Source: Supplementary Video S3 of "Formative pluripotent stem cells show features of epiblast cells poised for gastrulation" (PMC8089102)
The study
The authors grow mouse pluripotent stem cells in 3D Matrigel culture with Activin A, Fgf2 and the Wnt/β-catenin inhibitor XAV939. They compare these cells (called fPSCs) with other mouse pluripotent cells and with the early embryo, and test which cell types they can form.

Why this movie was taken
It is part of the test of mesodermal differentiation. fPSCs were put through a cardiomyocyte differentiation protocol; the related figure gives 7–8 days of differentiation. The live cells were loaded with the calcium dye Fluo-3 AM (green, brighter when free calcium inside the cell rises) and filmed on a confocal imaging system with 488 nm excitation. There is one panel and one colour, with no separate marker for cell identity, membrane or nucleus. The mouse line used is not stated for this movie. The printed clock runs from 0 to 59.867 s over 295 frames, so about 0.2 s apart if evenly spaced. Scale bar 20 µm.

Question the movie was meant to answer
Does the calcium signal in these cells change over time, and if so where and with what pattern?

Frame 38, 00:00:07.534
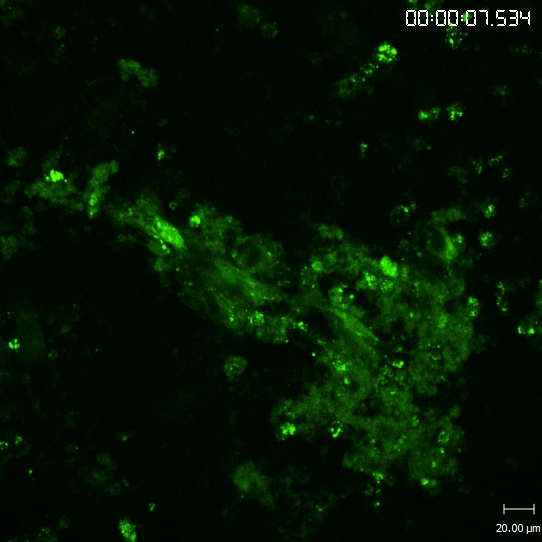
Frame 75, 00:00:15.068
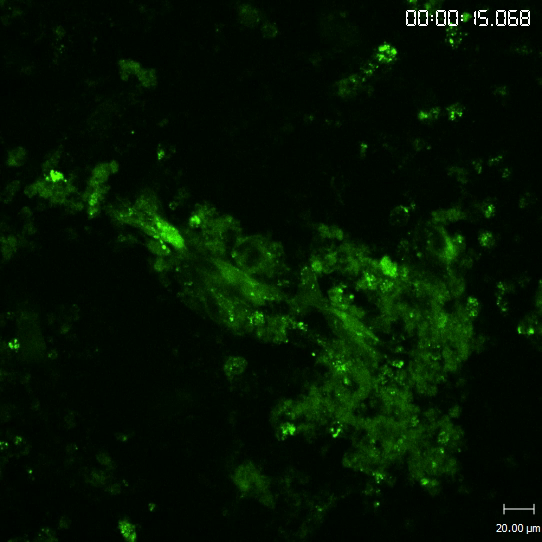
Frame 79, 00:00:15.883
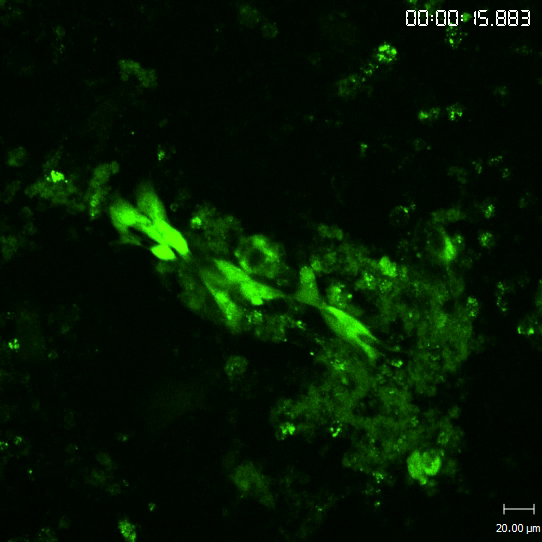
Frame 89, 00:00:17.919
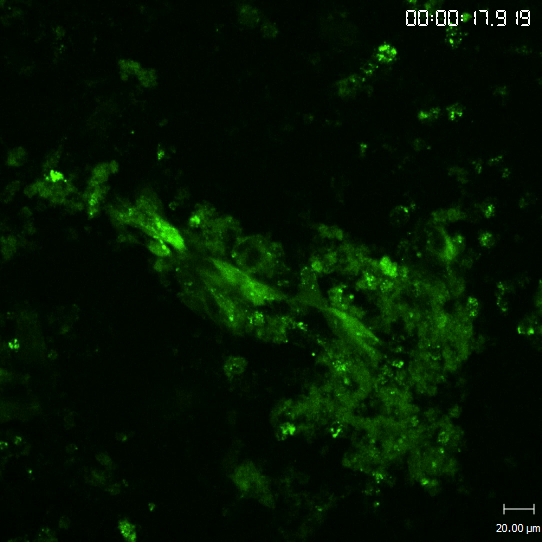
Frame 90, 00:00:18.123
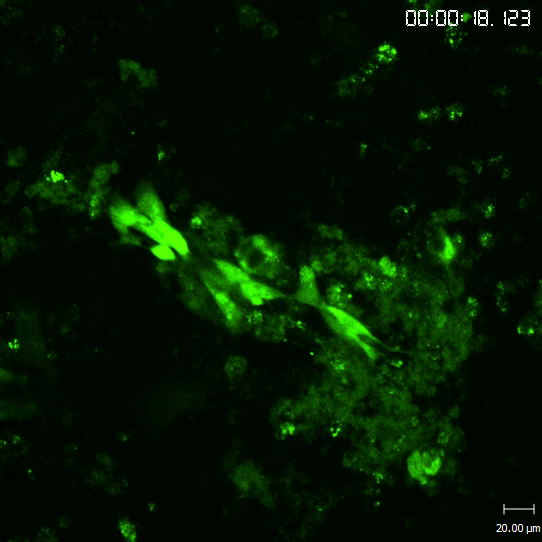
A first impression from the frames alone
The irregular rhythm is grouped: one short cycle, then two or three lengthening cycles, then a reset. Seen in frames, using beat times logged in the notes: cycles run about 1.4, 2.65, 3.05 | 2.25, 2.65, 2.85 | 2.2, 2.65-2.85, 3.05 | 2.25, 2.85, 3.05, 3.25 | 2.05, 2.65, 3.25, 2.85 | 2.05, 3.05, 2.65 | 1.85, 3.05 s. Seven cycles are 2.25 s or shorter and the rest are about 2.65 s or longer, with none between. Short cycles recur every third or fourth beat, and the first four groups lengthen steadily before resetting. Random pacing noise would not be expected to space the short cycles this evenly. Established knowledge: two coupled pacemakers (modulated parasystole), stepwise conduction delay with a dropped beat, or an extra trigger after slow store loading can all give grouped beats. Inference: two interacting pacemakers fit best, because a second oscillator is visible in the field. With 22 cycles timed to 0.2 s, the pattern is suggestive rather than proven.

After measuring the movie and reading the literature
A twice-as-fast cell is locked to grouped beats
In this one-minute calcium movie the heart-like cell network beats in a pattern of one short and then two or three long pauses, and a separate cell fires twice for almost every network beat with linked timing, so two rhythms are tied together, but which one steers the other is not settled.

The tests that would settle cause (a longer, faster film; silencing one cell; blocking coupling) cannot be run on this movie, and one test I could run, predicting the second half from the first, did not hold (p=0.28). So the claim is kept narrow.

Seen: in one culture of heart-like cells made from fPSCs, a strip of cells flashes with calcium together. I timed 23 flashes in six regions, which agree. Seven of 22 cycles last 1.6 to 2.25 s and fifteen last 2.6 to 3.25 s. The short ones come every third or fourth cycle (p=0.006 by shuffling, but p=0.03 once it is granted that two short cycles never adjoin). The reader's grouping stands. Steady lengthening does not: only five of eight steps go up, and two true classes are not proven.

Also seen: a cell at the right edge flashes on its own rhythm. It fired 46 times, with exactly one extra firing in 21 of 22 network cycles, and its timing is tied to the network (0 of 5000 shifted trains as close). This is the strongest result, and it supports the reader's second oscillator.

Association: the fast cell led the network by 0.16 to 0.28 s at the start of seven of seven short cycles, and by as much at only two of fifteen long ones (p=0.003). The preceding cycle length carries no such information, and a cell that only follows the network rarely reproduces the link (0-2.25% of runs). But the rule was found after looking; it is weaker among beats that do not follow a short cycle (p=0.07; p=0.017 with the cut-off refitted).

Direction is untested. The network clearly fires first at the end of four of seven short cycles; three are too close to call at 0.2 s per frame. A network that passively copies every second firing of the fast cell gives similar numbers in about one run in ten. The lead also falls after high-lead beats that no short cycle follows, so the short cycle cannot be called a reset. A hidden common driver remains possible.

In the bright-field movie one of four aggregates is irregular, without even grouping. The paper calls the signals 'typical' and shows three stills; Figs 6 and S8-S10 contain no rhythm analysis. Phase resetting and N:M locking are already shown in human stem-cell spheroids (PMC12900431). What is left is one spontaneous example, useful as a caution that a 'functional' culture can hold more than one rhythm.

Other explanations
1. Network is a passive follower of every second fast-cell firing, with variable delay (15%). For: not excluded (9.6% and 11.8%). Against: network fires first by >0.1 s at the end of 4 of 7 short and 3 of 15 long cycles, which needs a negative delay unless a shared source exists.
2. Hidden third pacemaker out of focus drives both (15%). For: one confocal plane; order of firing changes sign. Against: needs variable delays to each; nothing else with its own rhythm was found in the quiet-frame map.
3. Network grouped by its own store loading or refractoriness, fast cell merely follows (12%). For: no short cycle follows a short one (0 of 7). Against: follower model matches in 0-2.25% of runs; fast cell is ahead by >0.1 s at the end of 9 of 15 long cycles.
4. Chance grouping on top of real locking (overlaps with the main explanation; the even spacing is p=0.03 under the stricter null).
5. Artefact (<1%): no duplicated frames, same beats in six regions; the fast cell brightens in place between network beats. Saturation affects mainly the tip.

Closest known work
Nearest, opened by keyword: PMC12900431, human stem-cell heart spheroids paced by light: phase resetting, N:M entrainment and a modulated-parasystole model with delays. Same: locking and phase-dependent timing. Differs: imposed stimulus and patient ECGs. Left as new: only a spontaneous example, one cell near 2:1 with a network, in one mouse fPSC-derived culture.
PMC3123623 (opened): cardiomyocytes joined through fibroblasts synchronise, lose and regain synchrony; delays 0.7-11 ms, not grouped in passages read.
PMC8178324 (opened): attached clusters settle on a slower common rhythm; no 2:1 in passages read.
PMC5797104 (opened): theory of a mechanically paced cardiomyocyte, entrainment and phase slips.
PMC8920264 (abstract opening only): pacemaker translocations in 2D cultures.
Other searches gave nothing closer in openly licensed text. Classic chick-aggregate work is recalled, not checked.

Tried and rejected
Steady lengthening in groups: 5 of 8, p=0.35. Two-class fit: undecided. Serial lag-1 correlation of cycles: -0.30, p=0.12. Previous cycle as predictor: none. Lead v cycle measured from the fast cell's firing: rank correlation no longer significant (-0.28, p=0.21), although the short/long split holds. First-half rule tested in second half: p=0.28. 'Reset' by short cycle: not specific. Passive-network model: not excluded. Path of the extra firings: none visible. S2 upper-right aggregate: possible multiples of 19.4 frames, p=0.025 after scanning, weak; not evenly grouped. S2 regions R and bg: periodic frame noise.

